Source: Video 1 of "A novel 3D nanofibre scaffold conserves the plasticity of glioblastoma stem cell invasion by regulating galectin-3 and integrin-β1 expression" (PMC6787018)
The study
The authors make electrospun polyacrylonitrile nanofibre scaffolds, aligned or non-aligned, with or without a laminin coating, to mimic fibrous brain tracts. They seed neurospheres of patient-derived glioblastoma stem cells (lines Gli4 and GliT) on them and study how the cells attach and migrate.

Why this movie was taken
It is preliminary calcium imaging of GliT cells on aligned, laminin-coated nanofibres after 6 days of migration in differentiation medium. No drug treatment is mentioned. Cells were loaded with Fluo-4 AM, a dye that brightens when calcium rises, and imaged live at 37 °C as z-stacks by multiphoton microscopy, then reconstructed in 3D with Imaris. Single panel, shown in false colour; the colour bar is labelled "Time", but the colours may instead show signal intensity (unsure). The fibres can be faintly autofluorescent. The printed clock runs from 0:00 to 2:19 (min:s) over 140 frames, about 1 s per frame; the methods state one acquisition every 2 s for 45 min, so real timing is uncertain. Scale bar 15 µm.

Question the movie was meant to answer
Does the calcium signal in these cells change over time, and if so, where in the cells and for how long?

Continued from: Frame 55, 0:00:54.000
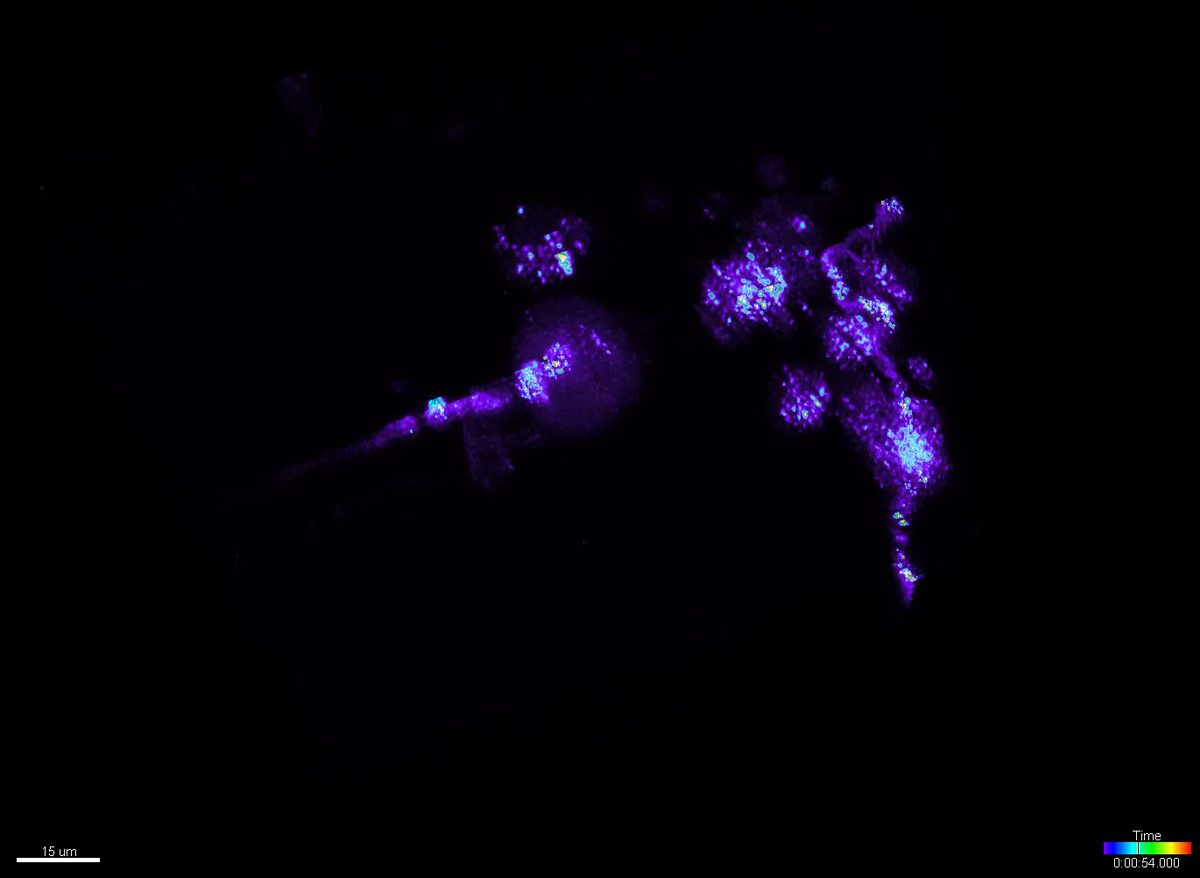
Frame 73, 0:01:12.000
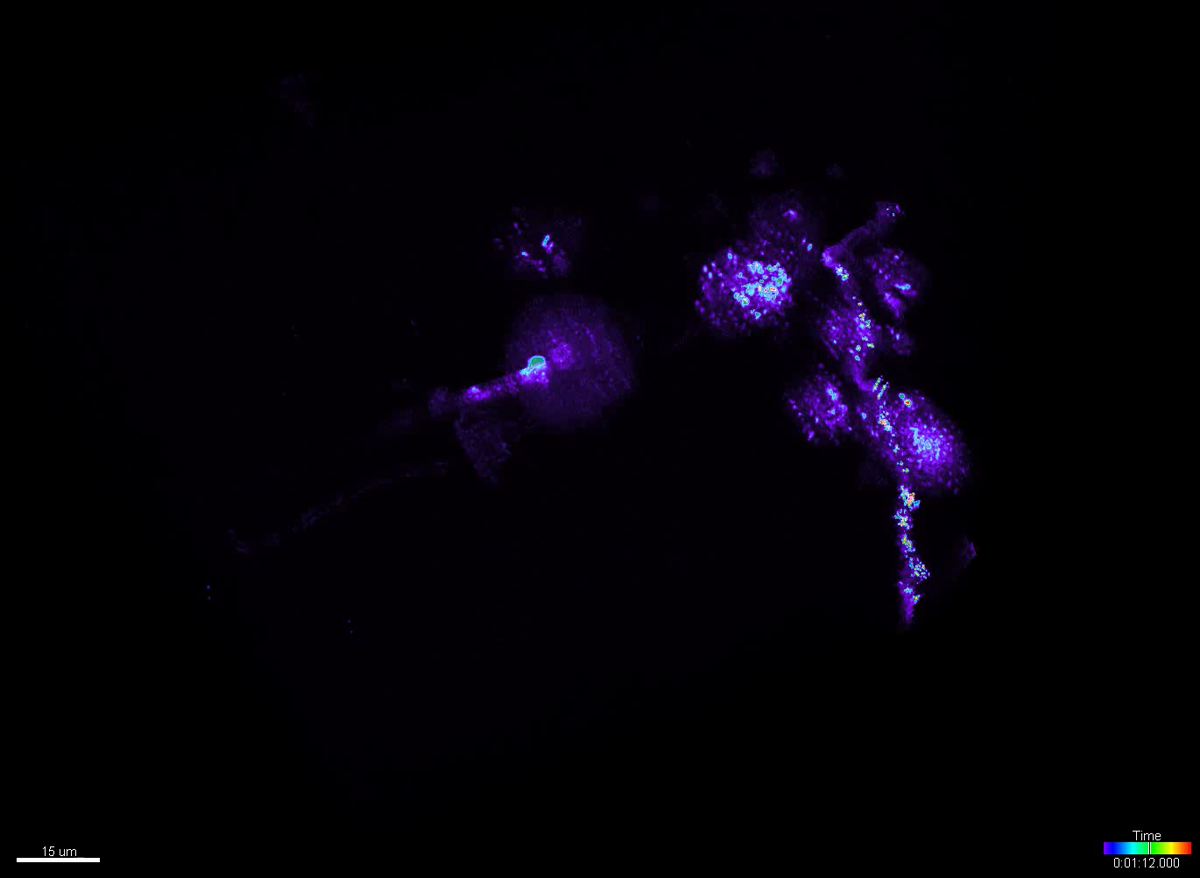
Calcium activity, if that is what Fluo-4 reports here, now occupies most of the right-hand group's descending process. Scattered hotspots at its tip and upper part strengthen unevenly, and by 72 s intense beads line nearly its whole length, suggesting recruitment of several ER release or membrane-entry sites. The adjacent soma slides aside and keeps dimming, exposing a beaded strand that appears continuous from the upper arm, past the soma, to this tip. The process may therefore belong to another cell, which weakens my earlier treatment of that soma as its source. The arm's basal cluster peaks around 57 s, flares again near 66 s and then weakens, but lower spots were already lit, so a travelling wave remains unproven.

In the large lower cell, the bead at the soma edge condenses from about 58 s into a smooth, bright spot roughly 3 µm across, unlike the speckled sites elsewhere. The outer bead briefly doubles at 62–66 s, then fades with the outer shaft and the patch inside the soma. A local calcium-rich swelling or compacted dye could explain the spot; lost shaft visibility favours changed geometry. The rounded cell dims again, while the near-edge cell stays bright, so there is still no shared response.

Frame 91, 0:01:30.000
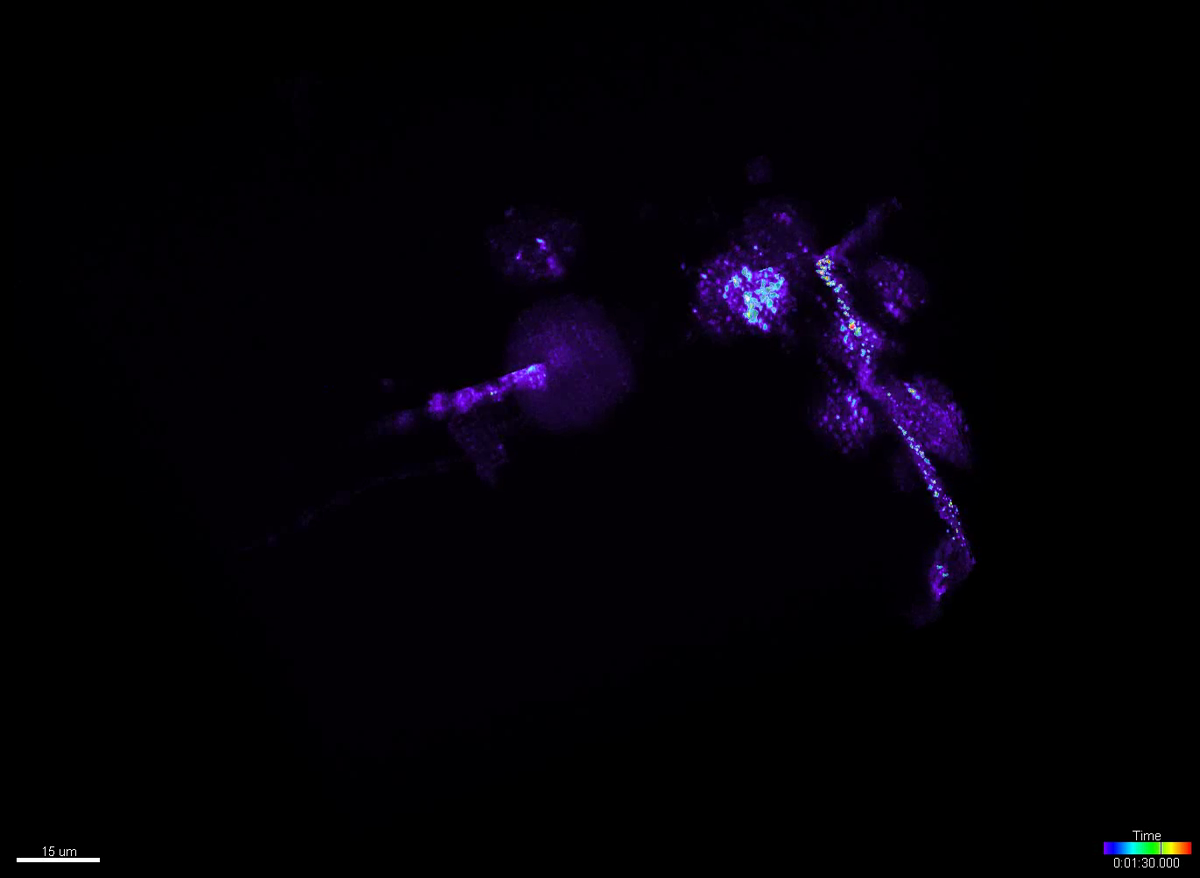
Calcium activity in the right-hand group now shifts along one thin strand, independently of the neighbouring soma. The row of beads seen at 72 s loses its tip signal first. Fluo-4 signal then gathers near the lower bend, into one intense cluster from about 78 s and a second from about 81 s, each about 4–5 µm long; they hold until about 88 s and break into small puncta by 90 s. A burst of ER release or membrane entry, then clearance by pumps, would fit. A second site, roughly 45 µm away at the base of the upper arm, brightens at 84–87 s and spreads into a row of spots by 90 s. It starts while the lower clusters are still bright and no front crosses between them, favouring independent sites over a wave.

The strand straightens and looks continuous past the soma, supporting a separate process, though this movement may also concentrate dye. The soma itself fades slowly throughout, so its long elevation was not permanent dye retention unless it left the sampled depth; bleaching could also contribute.

In the large lower cell, the smooth basal spot dissolves as the proximal shaft reappears, again suggesting changed geometry.

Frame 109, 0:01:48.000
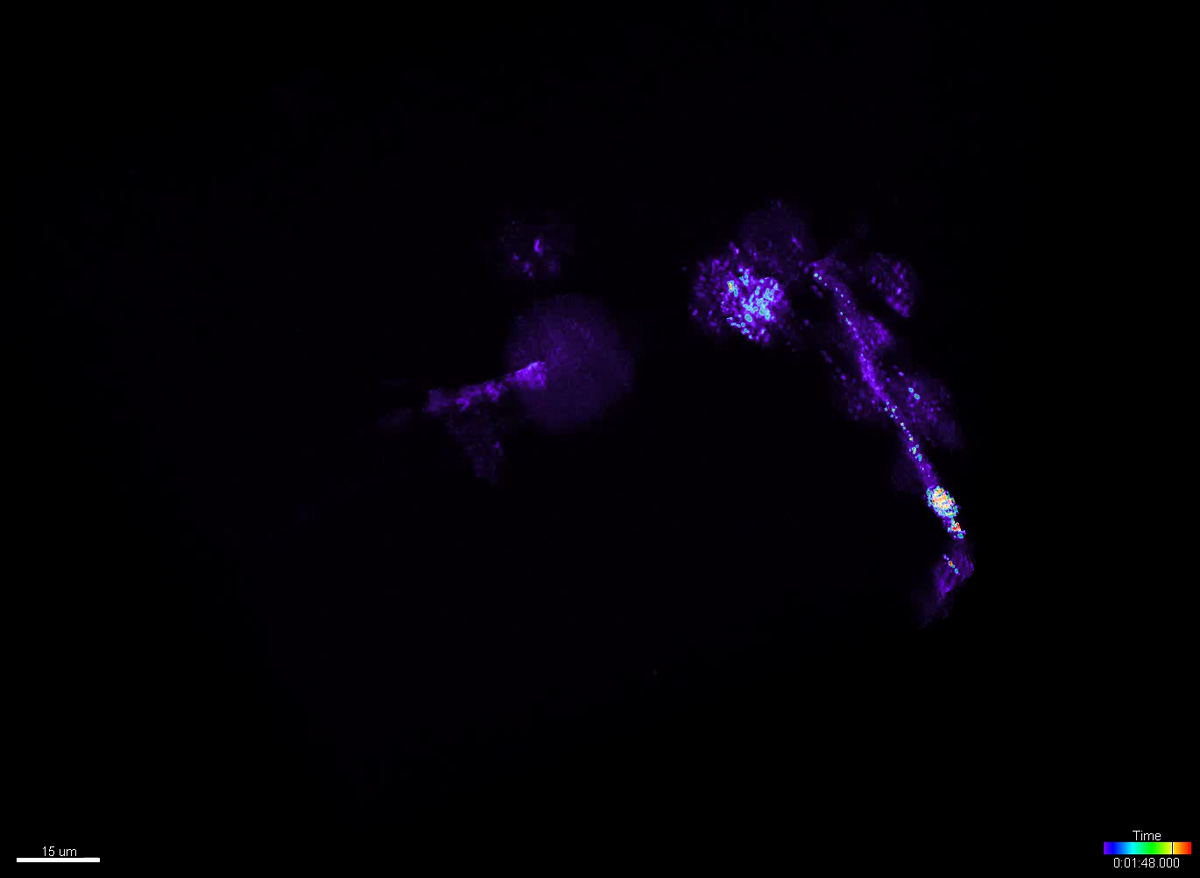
The thin strand of the right-hand group again produces a strong local calcium candidate near its lower bend. Weak Fluo-4 clusters flare there at 91–93 s and are nearly gone by 94 s, then beads reappear higher up at 99–102 s. Signal gathers nearer the bend from 103 s and becomes an intense spot about 5–6 µm across by 108 s. With the earlier burst that ended near 88 s, this supports a recurring hotspot, probably clustered ER release or membrane entry at a varicosity. The beads' roughly 9 µm shift could be spreading release, but also moving cytoplasm or organelles.

The strand and neighbouring cells move less than before, making bulk displacement a weaker explanation. The spot is, however, wider than the shaft, so local swelling may contribute. The upper site flares at 92–93 s, together with the weak lower flare, and goes quiet by 105 s as the lower one rises; no continuous front links them.

The rounded cell, the strand-side soma and the large lower cell's process dim, while the near-edge cell stays bright. Bleaching or lost depth could contribute, but there is still no shared rise.

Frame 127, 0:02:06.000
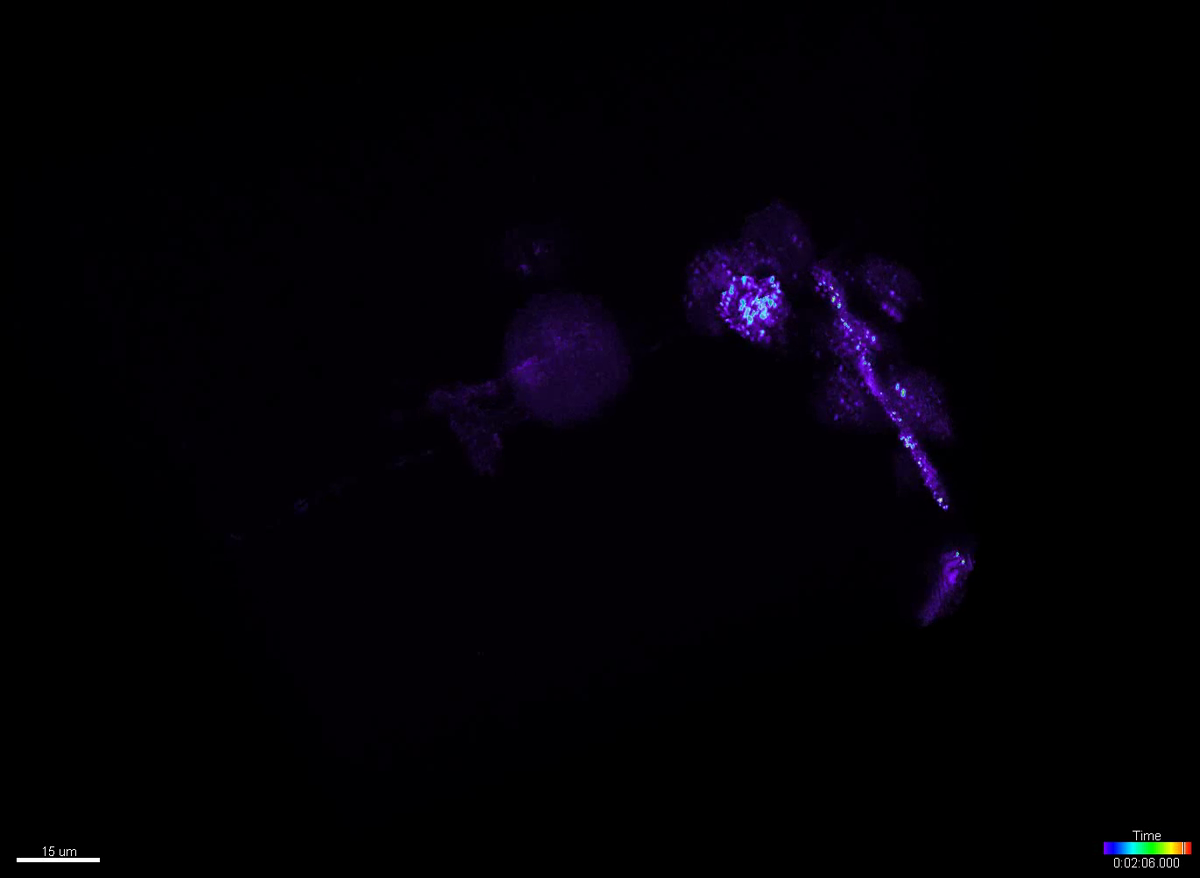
The intense calcium candidate near the strand's lower bend ends within about 6 s. Its Fluo-4 signal breaks up from 110 s, flickers once more at 112 s and leaves a row of beads by 114 s, a speed that fits clearance by SERCA and plasma-membrane pumps. The swelling disappears with it, however, so a varicosity emptying its dye-rich cytoplasm could look the same.

As it fades, two sites higher on the strand, up to about 45 µm away, are already bright at 110–111 s. The upper row stays active until about 120 s, then weakens. Upper and lower sites overlap here, as they did in the earlier bursts, so they do not simply take turns; separate ER-release or membrane-entry sites fit, with no traceable front. A gap of about 8 µm opens between the strand and its terminal segment, through retraction, thinning or lost depth, so the bend can no longer be followed.

The near-edge cell stays bright and the large lower cell's soma is steady, while that cell's process and the rounded cell nearly vanish. Uniform bleaching alone does not explain this, and no shared rise appears.

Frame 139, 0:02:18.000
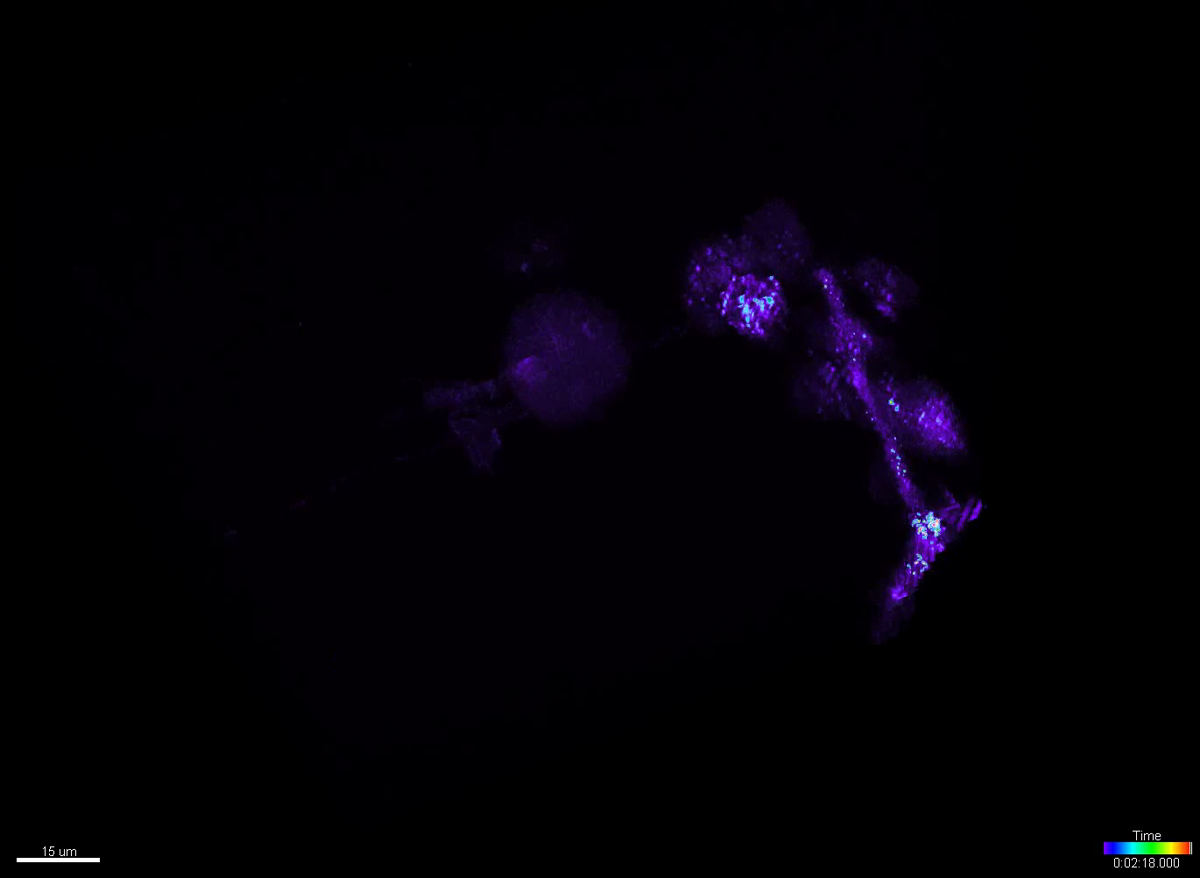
The strand of the right-hand group lights up at its lower bend again, but this time movement comes first. The terminal segment shifts and extends toward the strand at 128 s; in the next step the two rejoin and intense Fluo-4 signal fills the strand's end at once. It spreads sideways into a branched junction about 10 µm wide by 132–136 s, then drops sharply by 138 s, leaving a smaller cluster and spots along the terminal segment. With the earlier bursts near 78–88 s and 108 s this supports a recurring hotspot, probably ER release or membrane entry followed by pump clearance. Stretch-activated entry is one guess for this episode, because displacement leads.

The same order lets overlapping processes stack dye there, and the segment is cut off by the edge of the recorded volume. The gap was therefore not lasting retraction; movement or lost depth explains it better. However, the signal falls while the junction remains, which overlap alone explains less well.

The strand-side soma brightens from 129 s, possibly a slower rise, although it shifts too. The near-edge cell dims by about a fifth in the same few steps but remains the brightest soma, and the large lower cell stays dim, so there is no shared rise.

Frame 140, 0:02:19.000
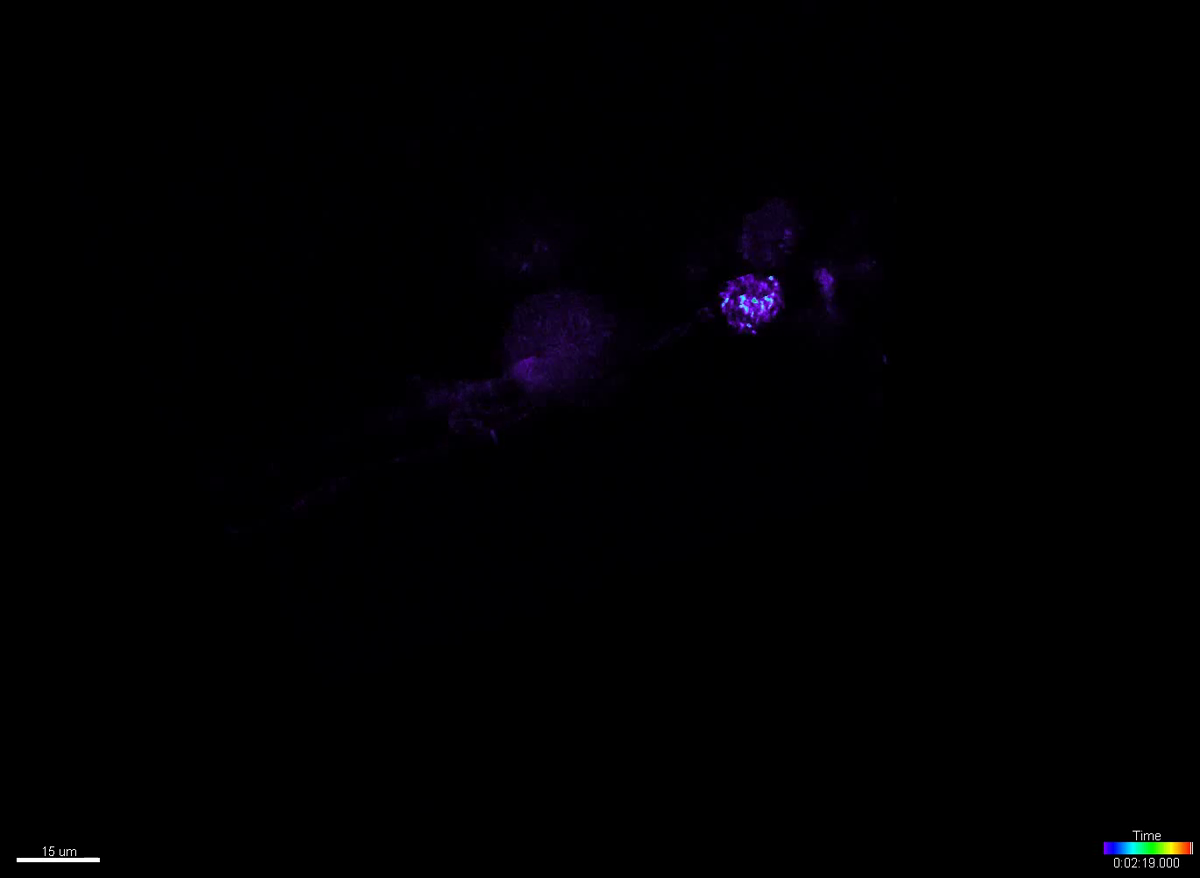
The strand and its neighbouring somata probably did not lose their calcium in this last step; part of their depth was most likely not recorded, perhaps because the final z-stack was incomplete. Pump clearance lowers Fluo-4 signal toward rest but should leave a dim outline, whereas here the lower strand, its bend and the strand-side soma disappear together, along with the faint background of that part of the volume, leaving only the strand's upper end. Simultaneous lysis is unlikely, so this step cannot time the end of the last burst.

The near-edge cell stays bright as a compact, granular body about 11 µm across, while the dimmer lobe beside it vanishes. My earlier one-sided release reading now looks doubtful, since two bodies at different depths probably overlapped. The large lower cell persists with a short stub of its process. A faint thin line beside that process, and its likely continuation toward the near-edge cell, remain as in the preceding steps; this is probably a nanofibre, although a thin cell process cannot be excluded.

Overall, the strand gives the best evidence for local, recurring rises lasting several seconds by the clock, with no shared response; the near-edge cell's lasting signal could be elevated calcium or retained dye.

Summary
Glioblastoma cells keep resting calcium low, and brief ER release or membrane entry can raise it locally until pumps clear it. Here Fluo-4 signal changed cell by cell, with no shared rise. The rounded cell was brightest at 0 s, lost more than half its bright area by 10 s, was sparse by 72 s and almost gone by 139 s. The large lower cell's soma faded to less than half while a bright spot flared at its process base (17–18 s) and three beads formed (by 30 s). The middle bead slid about 4 µm to the soma edge and condensed into a smooth spot (58–72 s), which then dissolved. In the right-hand group, the upper arm's tip stayed bright from about 29 to 43 s, then decayed unevenly until 54 s. A thin strand then became beaded along its length (72 s) and brightened repeatedly near its lower bend (78–88, 103–113 and 129–138 s, with a weak flare at 91–93 s). The near-edge cell kept most of its signal to the end. Cells and processes also shifted by several micrometres, several processes were cut by the edge of the recorded volume, and overall signal fell, so movement, changing depth, bleaching and dye loss overlap with any calcium change. Membrane entry and ER release could not be distinguished.

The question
Partly. The Fluo-4 signal clearly changes over time and differs between compartments. Processes show the most convincing changes, as local clusters lasting roughly 3–15 s by the clock; the strand's lower bend at 78–88 and 103–113 s is the best case, while the 129–138 s burst begins just after its terminal segment moves. Somata change more slowly: compare the rounded cell at 0, 30 and 72 s with the near-edge cell, still bright at 139 s. Fine puncta in the near-edge and rounded cells often keep their pattern over several steps, so part of their grain could be stable dye-filled structures, whereas the strand's spots usually rearrange faster. The movie does not prove that these are calcium rises, because Fluo-4 is not ratiometric and position and shape change too. Absolute durations remain uncertain: if the stated 45 min spans these 140 frames, each step is about 19 s and a ten-step burst lasts about 3 min. The final frame probably lost depth, so it cannot time an ending.

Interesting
The strand's lower bend brightens at least three times while its neighbours behave differently, and it does not simply alternate with the upper site. It could be a recurring calcium microdomain, perhaps at an adhesion or cell contact; the last burst follows displacement, so stretch-activated entry is one guess. Moderate confidence in recurrence, low in the mechanism. Test with a calcium-insensitive reference dye, faster imaging, and separate block of IP3 receptors, mechanosensitive channels and store-operated entry.

The large lower cell's process beads by 30 s, and one bead slides to the soma edge while the outer bead moves the other way. This could be retraction or the soma advancing along its process, with pearling under cytoskeletal or osmotic stress, possibly phototoxic. Moderate confidence in the sliding, low in the cause, since depth changes too. Test with a membrane marker, lower laser dose and a viability dye.

The rounded cell starts brightest and nearly vanishes, while the near-edge cell stays bright. They may differ in calcium handling, dye retention or health; unequal fading argues against uniform bleaching alone. Low confidence in any one cause. Test with a ratiometric genetic sensor, then ionomycin and chelator calibration.

